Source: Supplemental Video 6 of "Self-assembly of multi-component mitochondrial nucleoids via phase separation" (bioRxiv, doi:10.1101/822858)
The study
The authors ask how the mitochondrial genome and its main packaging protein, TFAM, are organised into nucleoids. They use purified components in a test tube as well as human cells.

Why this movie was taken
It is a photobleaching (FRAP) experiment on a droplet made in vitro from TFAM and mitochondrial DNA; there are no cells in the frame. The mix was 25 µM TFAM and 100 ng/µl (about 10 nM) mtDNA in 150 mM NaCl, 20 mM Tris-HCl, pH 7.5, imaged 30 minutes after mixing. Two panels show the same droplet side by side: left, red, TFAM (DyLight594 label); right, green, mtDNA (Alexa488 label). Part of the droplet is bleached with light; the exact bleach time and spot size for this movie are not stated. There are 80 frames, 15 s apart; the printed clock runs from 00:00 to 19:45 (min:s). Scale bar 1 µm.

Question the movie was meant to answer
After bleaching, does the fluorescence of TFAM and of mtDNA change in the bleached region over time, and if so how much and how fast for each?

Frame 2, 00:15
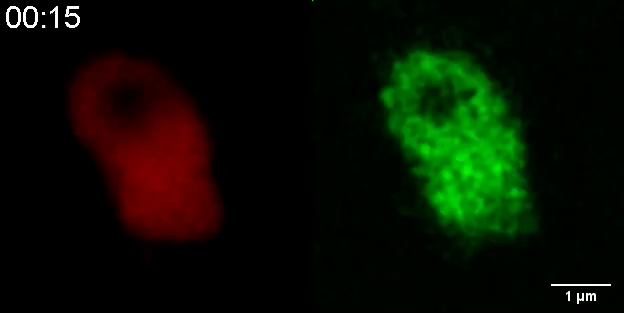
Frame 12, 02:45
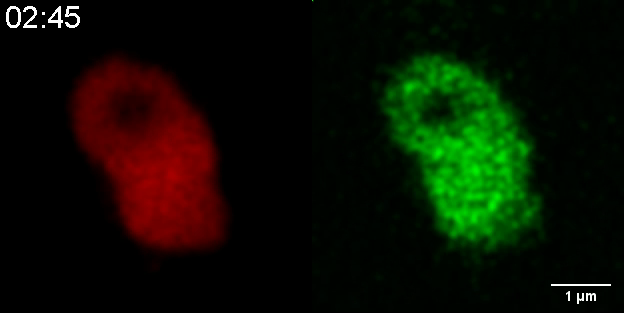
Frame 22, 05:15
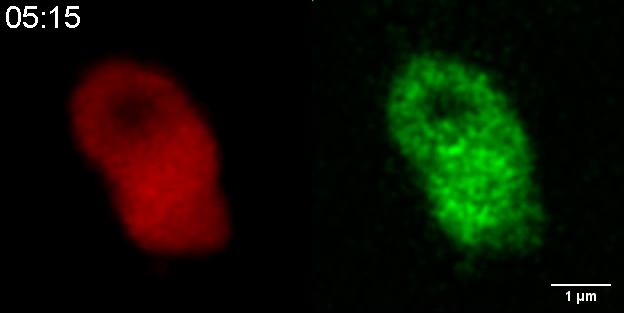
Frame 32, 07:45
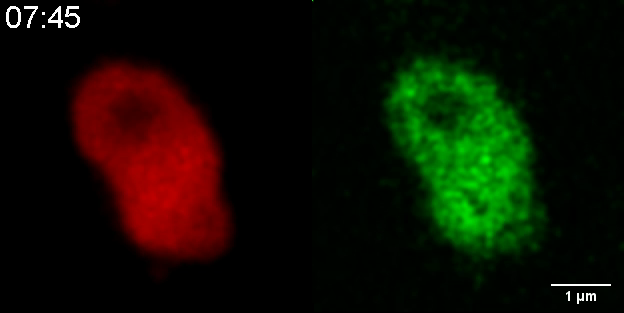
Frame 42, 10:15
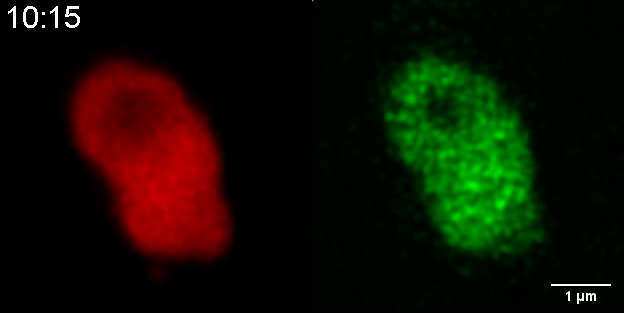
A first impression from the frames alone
TFAM 'recovery' may be addition on top of a locked population, not exchange. Frames: hole, lobe and unbleached end gain similar TFAM signal, so the hole stays visible at 19:45 with about the same width and, by the notes' measurements, about the same deficit in signal units. Inference: apparent recovery depends on normalisation. The hole reaches about 52% of the unbleached end, close to its own pre-bleach level in raw signal (0.52 x 1.7, about 0.9), yet shows almost no loss of the original deficit. TFAM present at the bleach could therefore be nearly as immobile as mtDNA, with a second, incoming population giving the recovery. That would change the simple 'TFAM mobile, mtDNA immobile' reading. Slow replacement from solution plus upward brightness drift could mimic it.

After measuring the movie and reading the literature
Bleached TFAM hole stays while whole droplet brightens
In one test-tube droplet the bleached patch of the DNA-packaging protein TFAM seems to recover, but the rest of the droplet gains nearly the same amount of signal, so the patch stays as far below the rest as just after bleaching; new protein added on top of a locked population would do this, but so could ordinary exchange with a slow rise in brightness.

The claim that TFAM is locked could not be tested directly: the old molecules are not followed, there is no unbleached droplet in the frame, and this is one droplet of one. What follows separates what is seen from what is inferred.

Seen. FRAP is usually read as bright molecules mixing with bleached ones, which must shrink the difference between them. Here it hardly shrinks. After alignment on the mtDNA, the TFAM hole rises from 18 to 112 units and the unbleached end from 106 to 198. Their difference is 89.9 over the first ten post-bleach frames and 85.9 over the last ten. In 37 blocks across the droplet core, later TFAM equals early TFAM plus a constant: slope 1.00 (0.97-1.02) at frames 9-12, 0.99 (0.96-1.02) at ten minutes, falling to 0.91 (0.85-0.96) at the end. The hole/end ratio nevertheless climbs from 0.17 to 0.56. The first reader's observation is right, with slight closing late. Saturation is negligible, and noise variance over mean stays near 0.20, which argues against detector or display gain.

The TFAM-only droplet is roughly similar: deficit 43, then 32-40, then 29. In a half-bleached nucleoid of a living cell the deficit closes from 84 to 11, as the paper's Fig 4D also shows, so the measurement can detect mixing.

Inferred. Addition on top of a locked population is the simplest account. Label is about one in a hundred TFAM molecules, so more label need not mean twice the mass. But exchange of 47% with a 1.73-fold brightness rise fits almost as well early and only moderately worse late, using a single pre-bleach frame. Against locking: the background in the TFAM-only movie rises 1.52-fold; if that is brightness, its deficit really falls from 43 to about 19. The mtDNA pattern expands 6%, which should dilute locked TFAM. I give the two accounts about 45% each.

Source. Fig 3H shows this droplet brightening with its hole kept; Fig 3J plots only a normalised curve; the text says TFAM diffuses within the droplets and reports half of TFAM immobile in TFAM-only droplets. Fig 2B's example does not evidently brighten. Depending on normalisation, a 0.5-um-radius region here ends at 1.12, 0.77 or 0.65. Supplementary Figs S3 and S4 hold no in vitro FRAP. PMC8580480, opened, already separates diffusion from boundary supply. New is only the constant deficit in this droplet.

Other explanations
(1) About 45%: ordinary exchange or diffusion plus a common brightness rise (excitation, focus, dye or label content). m=1.73 and f=0.47 at the end fits nearly as well early (rms 3.7 v 3.6 at 2.5 min) and worse late (12.4 v 8.2 pixelwise; 10.0 v 6.1 in blocks), relying on one pre-bleach frame. For: S5 field background rises 1.52-fold; if that is brightness, S5's final deficit of 29 becomes about 19 against 43 at first, i.e. real closing (arithmetic; display offset unknown). Against: m(1-f) must stay near 1 for 12 min here and roughly in S5. Flat variance/mean excludes detector gain, not more photons. (2) About 5%: focus or depth change alone: green does not rise and the hole does not sharpen; green bleaching weakens this test. (3) About 2%: display rescaling, against it a check. (4) About 3%: bleached dye returning from a dark state; it should favour the hole, not seen. (5) Internal diffusion at constant total TFAM signal: excluded here, unbleached parts rise and the deficit stays.

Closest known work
Nearest: source preprint 10.1101/822858 (opened): same droplet; reports recovery, a half-immobile fraction for TFAM-only droplets, and shows brightening in Fig 3H; does not report constant end-minus-hole deficit. PMC8580480 (passages opened): separates internal diffusion from boundary supply in condensates, and notes a small 'fast and uniform recovery with unknown cause' in PGL-3; different protein, no locked pool. PMC13142342 (one passage opened): refers to continuous TFAM exchange in small TFAM-DNA complexes. PMC10648231 (passages opened): nucleoid review, no matching FRAP. PMC13645380 (abstract opening only): FRAP struggles to distinguish rate-limiting steps. The EMBO J version was not found by search. Left as new: only the measured constant TFAM deficit with near-uniform gain in this droplet, roughly in S5.

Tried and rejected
Gaussian hole fits hit their width limit; radial profiles used instead. Phase-correlation registration wandered; mtDNA affine fit used. Red half-maximum outline overstates expansion because the bleach dimmed the lobe. Display gain and saturation tested and not supported. Constant-total exchange and pure gain fitted and rejected. The test of gain against the pre-bleach pattern favours a constant but has little power.

